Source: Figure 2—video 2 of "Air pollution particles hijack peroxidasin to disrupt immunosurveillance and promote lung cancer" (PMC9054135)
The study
The authors expose mice to fine particulate matter, either from polluted air (PM1, under 1 µm) or from tobacco smoke (TSP), and study lung tumours, T cells and the structure of the lung tissue matrix.

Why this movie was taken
It is one of a set of three comparing T cells on lung slices from control, PM1-exposed and TSP-exposed mice; this is the PM1 one. Mice received PM1 through the trachea and the lungs were taken for 50 µm frozen sections (exposure for this experiment appears to be 7 days). Jurkat T cells (a human T cell line, standing in for cytotoxic T cells) were stained with Calcein-AM (green, live cells), added at one side of the slice, left 1 h at 37°C and gently washed. The chemokine IP-10 (5 µg/mL) was added at the other side. The lung tissue is not labelled. Single panel, confocal; the methods give one image every 3 min for 1 h, but the file has only about 7 distinct images, many repeated. No clock or scale bar is printed.

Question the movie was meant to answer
How do T cells move, if at all, on lung tissue from PM1-exposed mice, in displacement, distance and velocity?

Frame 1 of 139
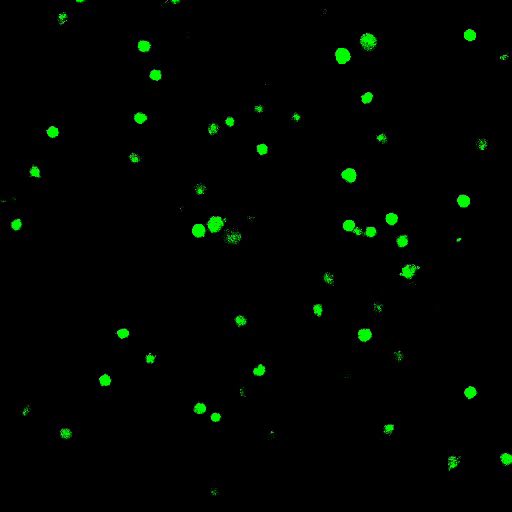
Calcein-loaded Jurkat T cells have settled on a lung section from a PM1-exposed mouse and stayed on through the wash, and the question is whether they can crawl across it toward IP-10. IP-10 (CXCL10) normally acts through CXCR3, a G-protein-coupled receptor that biases actin growth toward the chemokine source, so a responding T cell forms a leading edge and drags a narrow uropod behind. Because the section was frozen, the lung cells are dead and the tissue serves mainly as a matrix scaffold. Any effect of PM1 would therefore have to come through what it left behind, such as altered collagen, adhesion sites or retained chemokine.

At the start, the T cells are mostly single and scattered, with a few small groups. Most are round, and only a few have a lobed or uneven outline, so few show a clear migratory shape, although short protrusions could go unseen at this resolution. Intact cells with active esterases trap calcein, so the bright cells are alive. The dim, speckled ones may be leaking dye, poorly loaded or simply out of focus. The alveolar walls are unlabelled, so which structures hold each cell is unknown. One frame cannot show movement; round cells could be arrested, weakly attached or not yet polarised.

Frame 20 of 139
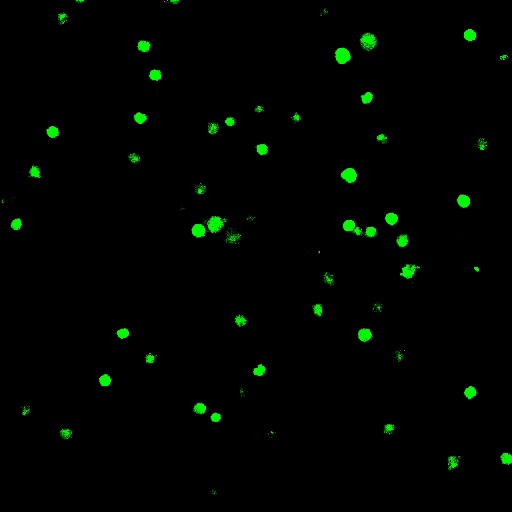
The T cells are staying put: over what is probably a single imaging step, almost every cell body keeps its position and its distance to its neighbours. The few lobed or ragged cells also hold nearly the same outline, so there is no sign of the leading-edge extension and rear retraction that crawling requires. Because the cells do not drift in the liquid either, they are probably held by adhesion or trapped in the matrix.

The exception is a small calcein-bright body, much smaller than a whole cell. It is lost from one spot, and a similar one appears about two cell diameters away. If it is the same object, a loose cell fragment drifting in the medium is more likely than a crawling T cell.

Retained calcein makes death an unlikely reason for the bright cells' stillness. PM1-altered matrix could be holding them, but a chemokine gradient not yet established or low CXCR3 on Jurkat cells would look the same; the control slices are needed to separate these.

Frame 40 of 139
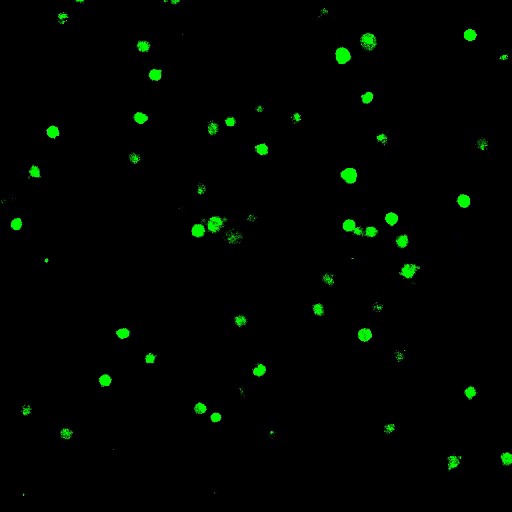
The T cells remain arrested: across another probable imaging step, cell bodies typically shift by only about 2% of a cell diameter, and the close groups neither spread apart nor draw together. The knobbed and ragged cells keep their irregularities on the same sides, as stable protrusions or attached neighbours would. T cells crawling well in other tissues cover about a cell diameter in a minute or two, which would be obvious here.

What changes is how much of each cell the calcein shows. About half the measured cells have slightly larger outlines, and the bright cell beside the touching row begins to taper on one side. A few faint cells lose signal while others gain it, and the larger cell of the close pair turns grainy inside. Spreading could enlarge a cell and dye leakage could dim one, but opposite changes in neighbouring cells also fit a small change in the level of the optical section, so neither spreading nor death can be read from this step.

Some small calcein-bright specks turn over at scattered, distant sites, as drifting fragments would, while a couple stay in place and are probably stuck to the slice. If the medium carries the loose ones, the T cells' stillness means they are anchored, perhaps through integrins or by matrix trapping.

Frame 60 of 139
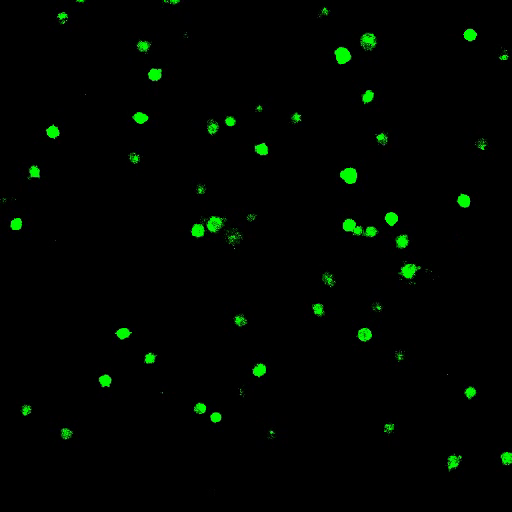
The T cells are still anchored, but more of them change outline where they sit. A knobbed cell, well apart from its neighbours, loses its side bulge and becomes a longer, smoother tilted oval, while its centre shifts by only a small fraction of a cell diameter. A bleb or short protrusion pulled back by cortical actomyosin would explain this, and so would a cell rolling on its attachment. Several bright round cells broaden in the same step: the large one above the touching row continues to widen, and the one in the lower field lengthens into points at opposite ends. Because such points do not share a direction, they are not a common leading edge toward IP-10. Spreading on the matrix is possible, but a small axial shift of the section could also reveal processes that were already there.

The ragged cell gains faint calcein-bearing specks about one and a half cell diameters to one side, where nothing was detected before, and more in its own fringe. Shed blebs, passing debris or a neighbour just entering the optical section are all possible; its body has not moved toward them, so this is not crawling. The other cells hold position, with no collective shift that would suggest a response to IP-10.

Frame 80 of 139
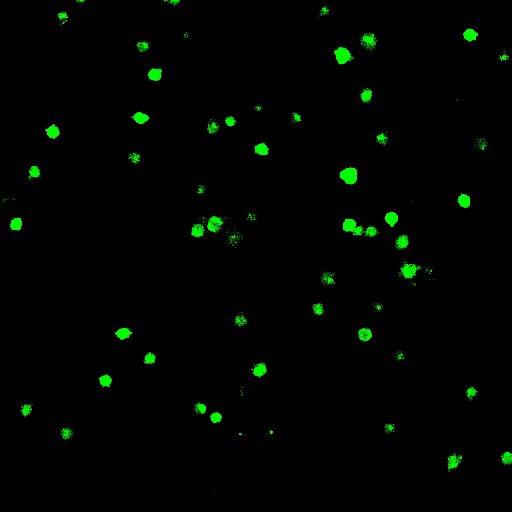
The T cells remain anchored while their outlines go on changing in place. The bright cell just beyond the short row of touching cells turns its slight point into a distinct nub, while its body stays put and round. A bleb, where cortical pressure pushes out the membrane, or a short actin-driven protrusion would fit, but nothing shows the nub gaining traction. The large cell near the upper edge gains corners and a faint side lobe, and a bright cell at the far upper margin gains a point. The cell that lost its knob changes again, from a tilted oval to a more upright, grainier body, with its centre barely moved; rocking on its attachment or a focus shift seems at least as likely as active retraction.

Beside the ragged cell, the faint specks have become a brighter, tighter cluster in the same place. This makes passing debris unlikely, and a dim neighbouring cell coming into the optical section, or fragments collecting on the matrix, more plausible. The ragged cell has not followed them. Neighbours keep their spacing, so this is local change without migration toward IP-10; whether PM1-altered matrix causes the arrest remains untested here.

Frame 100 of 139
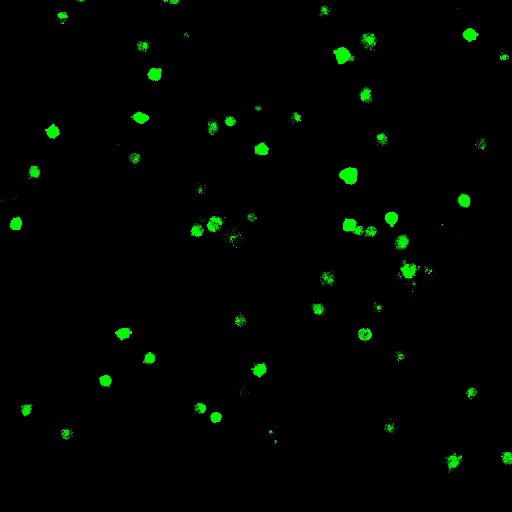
The T cells are still held in place, with no cell body travelling and the spacing within the touching row and between single cells unchanged. The nub on the bright cell beside that row persists on the same side, and the round body has not moved toward it or drawn out behind it. Blebs in other cells usually retract within 1–2 min (PMC4632591), so a nub seen in successive images is more likely a stable protrusion or an attached fragment, although repeated blebbing between images could look the same. The end cell of the touching row has squared off, and the large cell near the upper edge keeps its corners and side lobe, so angular outlines are now common among cells that do not travel.

The cluster beside the ragged cell gains signal again without moving, which favours a dim neighbour entering the optical section over scattered debris. A few faint specks also reach farther from the ragged cell's lower side; fragments or a thin, poorly resolved process would fit. One isolated speck disappears, and others appear elsewhere, consistent with loose debris.

Calcein is not kept evenly: both cells of the close mid-field pair are grainy, and one isolated lower cell is mottled inside. Cells that still fill brightly are alive but show no productive migration; for the grainy ones, dye loss and an axial shift cannot be told apart.

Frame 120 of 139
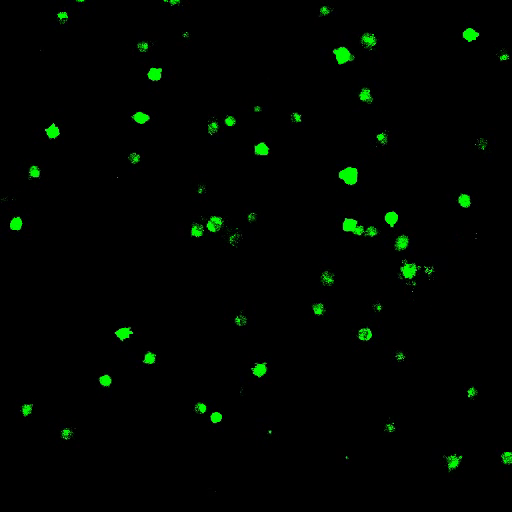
The T cells remain arrested, with the touching row, the nearby pairs and the single cells all keeping their spacing. If the distinct images are 3 min apart, they have held for about 18 min, and no tracked cell has moved more than about a fifth of its diameter. T cells in lymph nodes average more than 10 µm/min (PMC4865483). Jurkat cells are not lymph-node T cells, but on fibronectin in a CXCL12 gradient over 90% exceeded 1 µm/min (PMC7231302), which would have carried them more than a cell diameter along their paths by now.

The nub beside the row persists without clearly lengthening or drawing the body along, which favours a stable protrusion or attached fragment. Broadening of the bright cells has largely stopped, while many cells lose calcein-bright area, including two of the touching row that are now grainy. The cluster beside the ragged cell does the opposite, filling toward a compact body nearly a cell wide in the same place. A dim neighbour coming into the section is therefore the best reading. The specks below the ragged cell persist without reaching farther.

Jurkat motility is not lost in general, so the chemokine is a serious suspect: untransfected Jurkat cells stained almost entirely negative for CXCR3 and did not migrate to CXCL10 (PMC514893). That competes with PM1-altered matrix as the cause of arrest.

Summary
Live Jurkat T cells sit on a dead, frozen-cut lung scaffold, held by adhesion or trapping. Chemotaxis toward IP-10 would need CXCR3 signalling, a leading edge and cyclic release of the rear. The cells instead stayed arrested through all seven distinct images, about 18 min if these are 3 min apart, or longer if they span the stated hour. Neighbours kept their spacing, and touching groups neither separated nor gathered.

Their outlines did change. The knobbed cell in the upper field became a longer oval by frame 60 and more upright later. From frame 40 to frame 100 many bright cells broadened, several becoming pointed or angular, with points facing different ways; the widest gained roughly 40–50% in area. Over the same period others shrank or turned grainy. Spreading or protrusion is possible, but opposite changes in cells across the whole field also fit a slow axial shift of the section. Either way, nothing was converted into travel. Some small calcein-bearing specks came and went, probably as drifting fragments, and a few stayed attached.

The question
T cells on this PM1-exposed lung scarcely move in the plane. Among 35 well-tracked cells, net displacement is typically about 5% of a cell diameter and at most about a fifth, with path length typically about 10%. Assuming Jurkat cells about 10–12 µm wide and 3 min steps, that is about 0.6 µm net (at most about 2.5 µm) and a path of about 1 µm, or roughly 0.06 µm/min along the path. Much of this is probably tracking error or shape change.

Over the same number of images on control lung, most cells also stay near their places, but about one in eight of the well-tracked cells moves more than a quarter of a diameter, and one moves most of a diameter. None does so on the PM1 slice or in the TSP recording. The movies therefore agree with reduced movement after exposure, but rest on one field each, and the control field is more crowded. Velocities stay approximate without a scale or clock, and the PM1 movie alone cannot show cause.

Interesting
1. The chemokine response is uncertain. In earlier work untransfected Jurkat cells were almost all CXCR3-negative and did not migrate to CXCL10 (PMC514893), although Jurkat cells can crawl toward CXCL12 (PMC7231302). Movement on control lung may then be random or driven by other cues. Confidence that this matters is high, but CXCR3 in this batch is unknown; CXCR3 staining, a no-IP-10 control and CXCL12 as a positive control would test it.

2. Bright cells turn angular without moving (frames 1, 60, 100) while others fade, mottle or brighten. I am sure of the changed outlines, not of a changed cell shape. In the companion PM1 movie with labelled collagen, the tissue pattern also changes progressively, more than its small sideways shift suggests, so axial drift or tissue settling is a real concern. Z-stacks with a membrane dye, LifeAct, integrin blockade and a viability dye would separate spreading, drift and leakage.

3. Specks beside the ragged cell, first seen at frame 60, fill steadily into a compact body in one place by frame 120. A dim neighbour coming into the section is most likely; shed blebs collecting on the matrix remain possible. Confidence is moderate; z-stacks, annexin V and faster imaging would help.

